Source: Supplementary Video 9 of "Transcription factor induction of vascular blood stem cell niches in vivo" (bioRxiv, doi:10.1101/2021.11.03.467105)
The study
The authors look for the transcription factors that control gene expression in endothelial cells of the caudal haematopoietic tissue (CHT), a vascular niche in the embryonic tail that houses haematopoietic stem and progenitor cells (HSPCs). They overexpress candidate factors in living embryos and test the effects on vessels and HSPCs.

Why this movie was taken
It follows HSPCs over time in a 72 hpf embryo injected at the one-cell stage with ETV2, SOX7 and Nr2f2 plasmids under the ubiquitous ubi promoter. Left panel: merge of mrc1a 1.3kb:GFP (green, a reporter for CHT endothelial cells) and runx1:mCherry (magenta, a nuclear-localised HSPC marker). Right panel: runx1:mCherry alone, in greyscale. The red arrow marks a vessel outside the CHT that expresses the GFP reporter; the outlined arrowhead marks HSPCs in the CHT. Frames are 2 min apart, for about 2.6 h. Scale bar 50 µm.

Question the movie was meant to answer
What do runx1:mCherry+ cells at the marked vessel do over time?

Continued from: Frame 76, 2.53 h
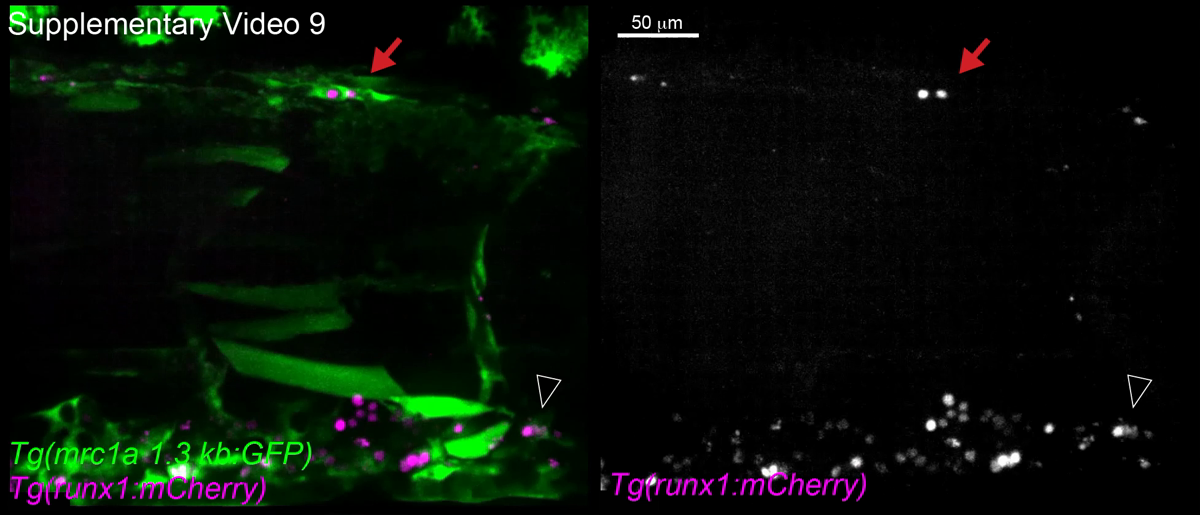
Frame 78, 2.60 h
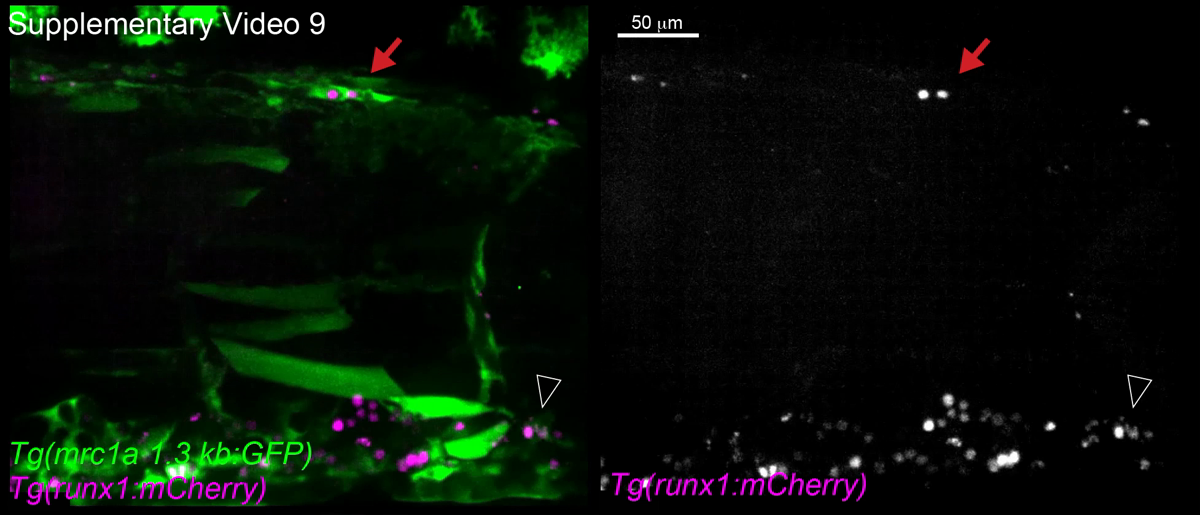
The two HSPCs at the marked vessel stay lodged to the end of the movie. Their runx1+ nuclei keep the gap they had just opened, about 12 µm between centres, so the slow crawl has paused. One remains inside the GFP+ pocket and the other rests just outside its wall. No cell joins or leaves. If they are daughters of a division, they have not dispersed; if they were overlapping residents, both are still held.

A small, dim runx1+ object is clear again on the dorsal vessel at 2.57 and 2.60 h, about 110 µm away, probably the one that crept closer earlier and drifted back. It is smaller than the lodged nuclei, so it may be an HSPC only partly in focus, or debris. In the CHT, the four daughters still lie beside their two undivided neighbours, while the nucleus ventral to them bends and changes outline without separating, more like a cell squeezing or turning than dividing.

Overall, HSPCs arrive, linger, shift along the wall and sometimes leave here, much as they do in the CHT. That supports niche-like retention at this vessel. This movie alone cannot show that the three factors cause it, and it shows division clearly only in the CHT.

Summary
In the embryonic tail, blood carries HSPCs through the vessels, and endothelium holds some of them for a time. At 72 hpf the CHT does this throughout the movie, and HSPCs also divide there: two runx1+ nuclei turn broad and dim by 0.84 h and split at 1.35-1.45 h into four daughters that stay together. The mrc1a:GFP+ dorsal vessel outside the CHT also holds HSPCs, in a GFP+ endothelial pocket. Six nuclei can be resolved at 0.64 h. Cells creep out of the pocket at about 0.1, 0.65 and 0.75 h and rest just outside; the outer cells then disappear one by one between 0.81 and 1.49 h. Another nucleus lodges at 1.42 h and is gone by 1.72 h. Two stay in the pocket, overlap as one outline near 1.9 h, and part from 2.09 h as one crosses the pocket wall. Fast cells streak past at 0.03, 0.41, 0.54, 0.71 and 1.65 h, so nearby flow continues. Adhesion to the endothelium probably holds the group, although a sheltered pocket could do so too. Occupancy is continuous, but falls from about six to two.

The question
The runx1+ cells at the marked vessel stay for minutes to hours, creep a few micrometres along and out of the endothelial pocket, and mostly leave, probably into circulation; at least one probably arrives. Frames at 0.00, 0.64, 1.28, 1.86 and 2.60 h show continuous occupancy, and 0.54 and 1.65 h show cells passing held ones. The movie clearly answers whether HSPCs linger and depart. It only partly answers whether they divide there: resolved nuclei increase at 0.64 and 2.09 h, which could be division or overlapping cells coming apart. Without a control embryo in this movie, retention cannot be attributed to the three factors.

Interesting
First, the CHT divisions give an internal reference. Each dividing cell swelled, lost over a third of its peak signal for about half an hour, then split within minutes into small nuclei. At the marked vessel the separating nuclei stay bright, are full-sized and part slowly to about 12 µm, so unmasking fits better, though crowding and saturated signal could hide mitosis. Unsaturated, deeper imaging with a cell-cycle reporter could decide.

Second, the GFP+ pocket resembles the endothelial pockets described around lodged HSPCs in the CHT and kidney marrow [PMC9391045], and its wall becomes lower as cells leave. Whether endothelium actively grips or merely relaxes is unknown; imaging endothelial membrane and HSPC cytoplasm together would test this. The GFP+ intersegmental vessel never visibly retains HSPCs, so reporter expression may not suffice; flow mapping and adhesion-molecule staining could help explain why.

Third, several apparent muscle fibres express mrc1a:GFP, and more are visible by 2.60 h, partly because of tissue shift. This could be leaky reporter expression or partial endothelial reprogramming: in other zebrafish work, Etv2 alone converts fast muscle into functional endothelium [PMC3708712]. The fibres keep a muscle shape here, so this movie cannot separate the two. Tagged plasmids, uninjected reporter embryos and a second endothelial reporter would.

